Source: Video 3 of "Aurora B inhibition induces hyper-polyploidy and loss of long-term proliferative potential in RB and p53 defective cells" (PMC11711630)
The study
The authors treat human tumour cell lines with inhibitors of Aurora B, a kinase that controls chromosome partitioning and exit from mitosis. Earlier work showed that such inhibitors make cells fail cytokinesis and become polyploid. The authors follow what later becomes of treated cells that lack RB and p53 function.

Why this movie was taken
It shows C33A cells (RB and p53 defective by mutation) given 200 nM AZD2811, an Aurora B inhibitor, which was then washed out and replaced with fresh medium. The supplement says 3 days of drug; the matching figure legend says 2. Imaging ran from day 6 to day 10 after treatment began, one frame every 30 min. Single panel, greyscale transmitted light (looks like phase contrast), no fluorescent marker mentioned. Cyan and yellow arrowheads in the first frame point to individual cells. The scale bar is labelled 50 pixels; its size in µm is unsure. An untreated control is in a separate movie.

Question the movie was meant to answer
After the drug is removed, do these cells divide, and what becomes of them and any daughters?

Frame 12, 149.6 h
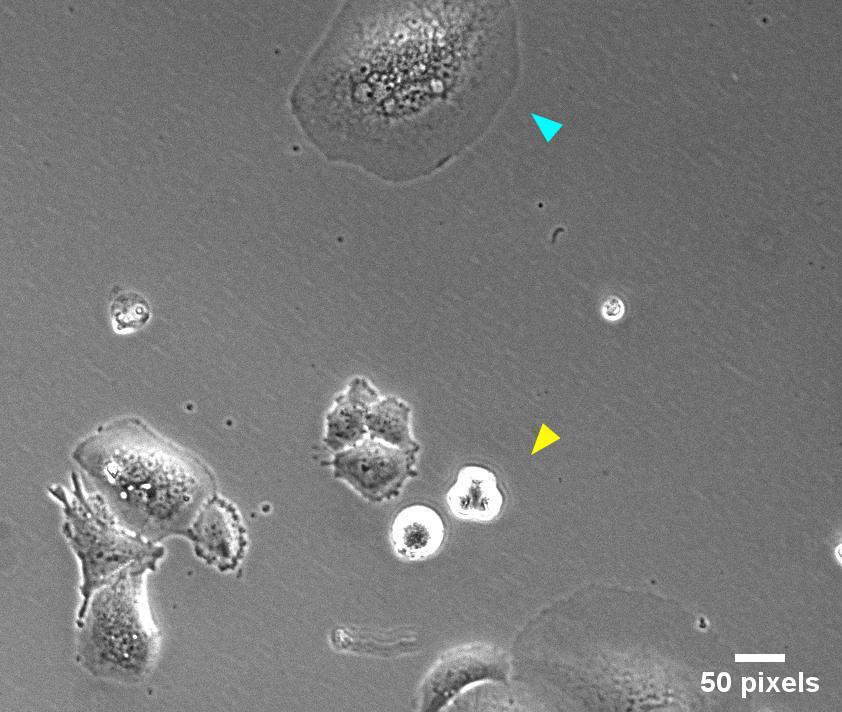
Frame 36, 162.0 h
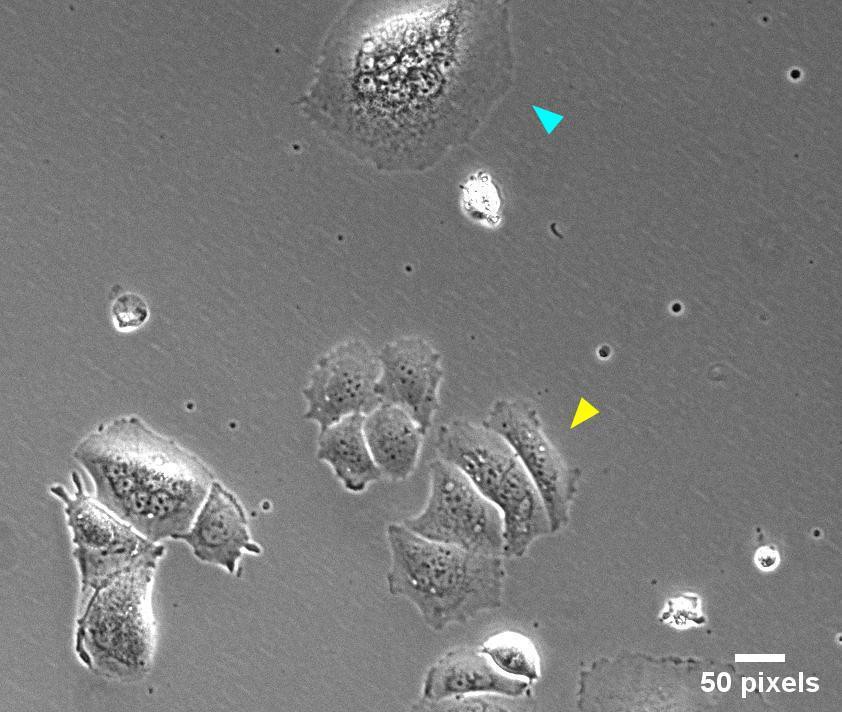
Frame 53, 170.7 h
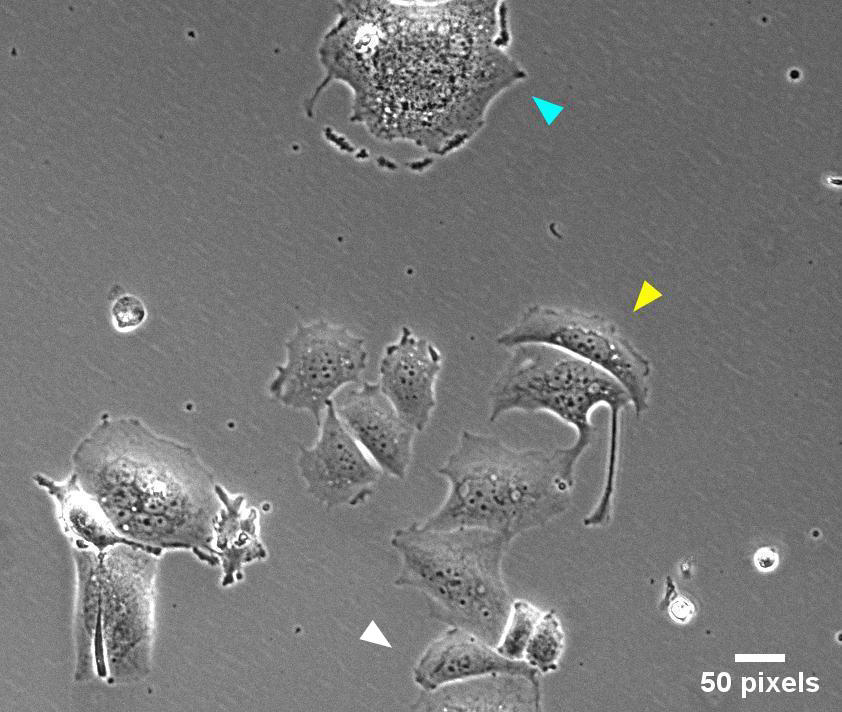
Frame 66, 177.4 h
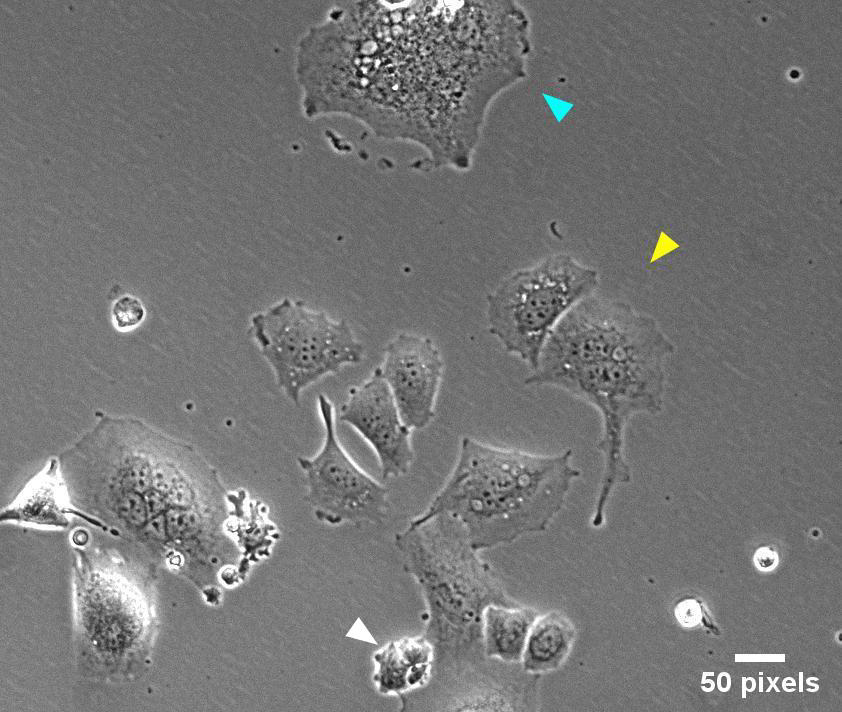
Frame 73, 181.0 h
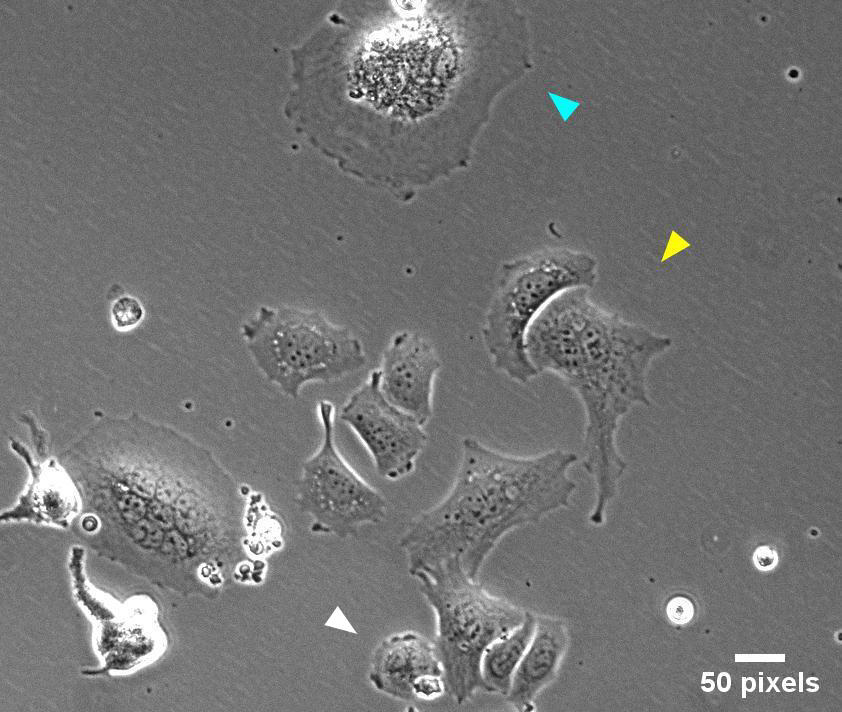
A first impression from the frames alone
The interval between mitoses stays near 39-41 h despite failed partition and very unequal daughter size. Frames: the mother is rounded by 148.6 h and its daughters by about 187.6 and 189.7 h. The upper daughter, which fails to divide, rounds again at about 227.2 h. The much smaller wedge-shaped product of the other daughter rounds at about 229.2 h. The four intervals are about 39, 41, 40 and 40 h, although one cell probably kept its whole doubled content and the other a small share. The broad third descendant has not rounded by 240 h. Established: cells born small often lengthen G1, and dilution of RB during growth is one proposed size-control mechanism. Inference: in cells without working RB, a timer may dominate over birth size and ploidy, and reduplicating one lineage's clock would keep cousins in step. The neighbour's lineage is a caution, with intervals that appear to range from about 23 to 45 h, so the match may be coincidence or a lineage-specific inherited rate.

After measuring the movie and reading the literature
One cell family keeps a 39-hour division rhythm
In one family of drug-treated cancer cells, four of five followed gaps between divisions were close to 39 hours despite a failed and an uneven division, but the fifth was longer than 49 hours and neighbouring cells ranged from about 23 to over 90 hours, so this is better read as relatives resembling each other than as a fixed timer.

The decisive tests of a size-blind timer could not be run: the movie has no DNA marker, no true volume, no RB-restored cells and one usable focal lineage. The tests that could be run went against it.

After washout some C33A cells keep entering mitosis, dividing unequally or failing to divide. The first reader saw intervals near 40 h in one family and suggested a timer dominating over size and ploidy in cells without RB.

The timing is real for 4 of 5 intervals. The marked mother rounds at frame 10. Her daughters round at 85-86 and 90; one begins to cleave and becomes one body again, the other forms three lobes and leaves a broad cell and a wedge. The remerged cell rounds at 162-163 and the wedge at 167. Following the cells through the gaps, including a crossing, showed no swap. The intervals are 75.5-80 frames, 38-40 h at 30 min per frame, CV 2.5%, with no splices. The legend and supplement state 30 min but Methods say 20 min, so hours are less sure than frames.

The fifth cell, the wedge's broad sister, has not rounded after 98 frames. An adjacent lineage gives 63, 82, 46 and about 89 frames, with discordant sisters. Other small cells take about 115 frames or show no mitosis for more than 163-180. In Video 2 one sister pair takes 37 and 40 frames. All are the same cell line, so RB loss alone cannot fix the interval. The untreated control was not tracked.

Rounded outlines give rough volumes only; the remerged cell grew about 1.6-fold, while the wedge may have doubled if it was born with one third, a share judged by eye.

I favour family resemblance plus selection. Cousins are known to correlate in cycle length. Independent draws would rarely agree this well (0.2%), but the best four of five relatives would do so 2-21% of the time under assumed correlations. The neighbour's discordant sisters count against inheritance and leave coincidence open. Published volume work finds near-adders, and Rb1 loss only weakens size control.

The paper shows this movie in Fig. 3D and mitosis-to-mitosis timelines under drug in Fig. 2C; it does not, in what I read, report intervals after washout. What is left as new is one small example, with cause untested.

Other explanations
1. RB-independent timer blind to size and ploidy (the reader's reading): about 5%. For: rounded volumes suggest rough doubling in similar times (a check with birth shares by eye). Against: 1 of 5 cells in the lineage exceeds 49 h; cells of the same line and dish run 46 to >180 frames; no RB-positive comparison.
2. Coincidence plus selection, with no inherited pace: about 18%. For: n=4, one lineage chosen after the fact, neighbour sisters discordant. Against: about 0.2% for four independent draws without selection.
3. Wrong lineage or event frames: about 1%; tracks look continuous, including the crossing.
4. Splice or frame artefact: <1%. An incorrect frame interval (20 versus 30 min) would rescale all hours alike and not affect the agreement.

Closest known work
Nearest: PMC7018508 (opened, passages): cycle lengths correlate among sisters, first and second cousins in neuroblastoma and mouse ES cell trees while ancestral correlations fade; modelled by inherited size and cycle speed with a minimum-size checkpoint. Same: cousins in step. Differs: normal divisions, many trees. Left as new: one small example in which the cousins are a remerged cell and a small product of a three-lobed division.
PMC11711630 (source, opened): Fig. 2C timelines of repeatedly failing C33A cells; under drug, wide intervals, no lineage or size comparison.
PMC6095894 (opened, passages): cultured cells are adders or near-adders; unequal HeLa and MDCK sisters partly even out. It argues against a timer in those lines.
PMC9452963 (opened, passages): Rb1 loss weakens but does not abolish G1 size control in mouse hepatocytes.
PMC6299096, PMC9822260, PMC12271079 (search openings only): inherited interdivision times. PMC2289843 (search opening only): multipolar cancer-cell mitoses with near-random segregation.

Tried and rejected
Frame repeats, splices, drift: none. Lineage swap at 126-144: none seen. Volumes from rounded outlines: rough only; the halo inflates them and a crude 6-pixel correction changes values. By these figures growth was not identical: the remerged cell went from 64 to 101 (1.6-fold, using its own mitotic volume), less than a doubling. One automated size (neighbour, frame 13) merged with adjacent cells and was dropped. The large cyan-marked cell was not used, because its last rounding ends in loss of the cell. Bottom-edge and left-edge cells were not tracked systematically, so the neighbour sample is small. Searches for RB-null birth-size timing and for cycle length of multipolar daughters gave no direct match.

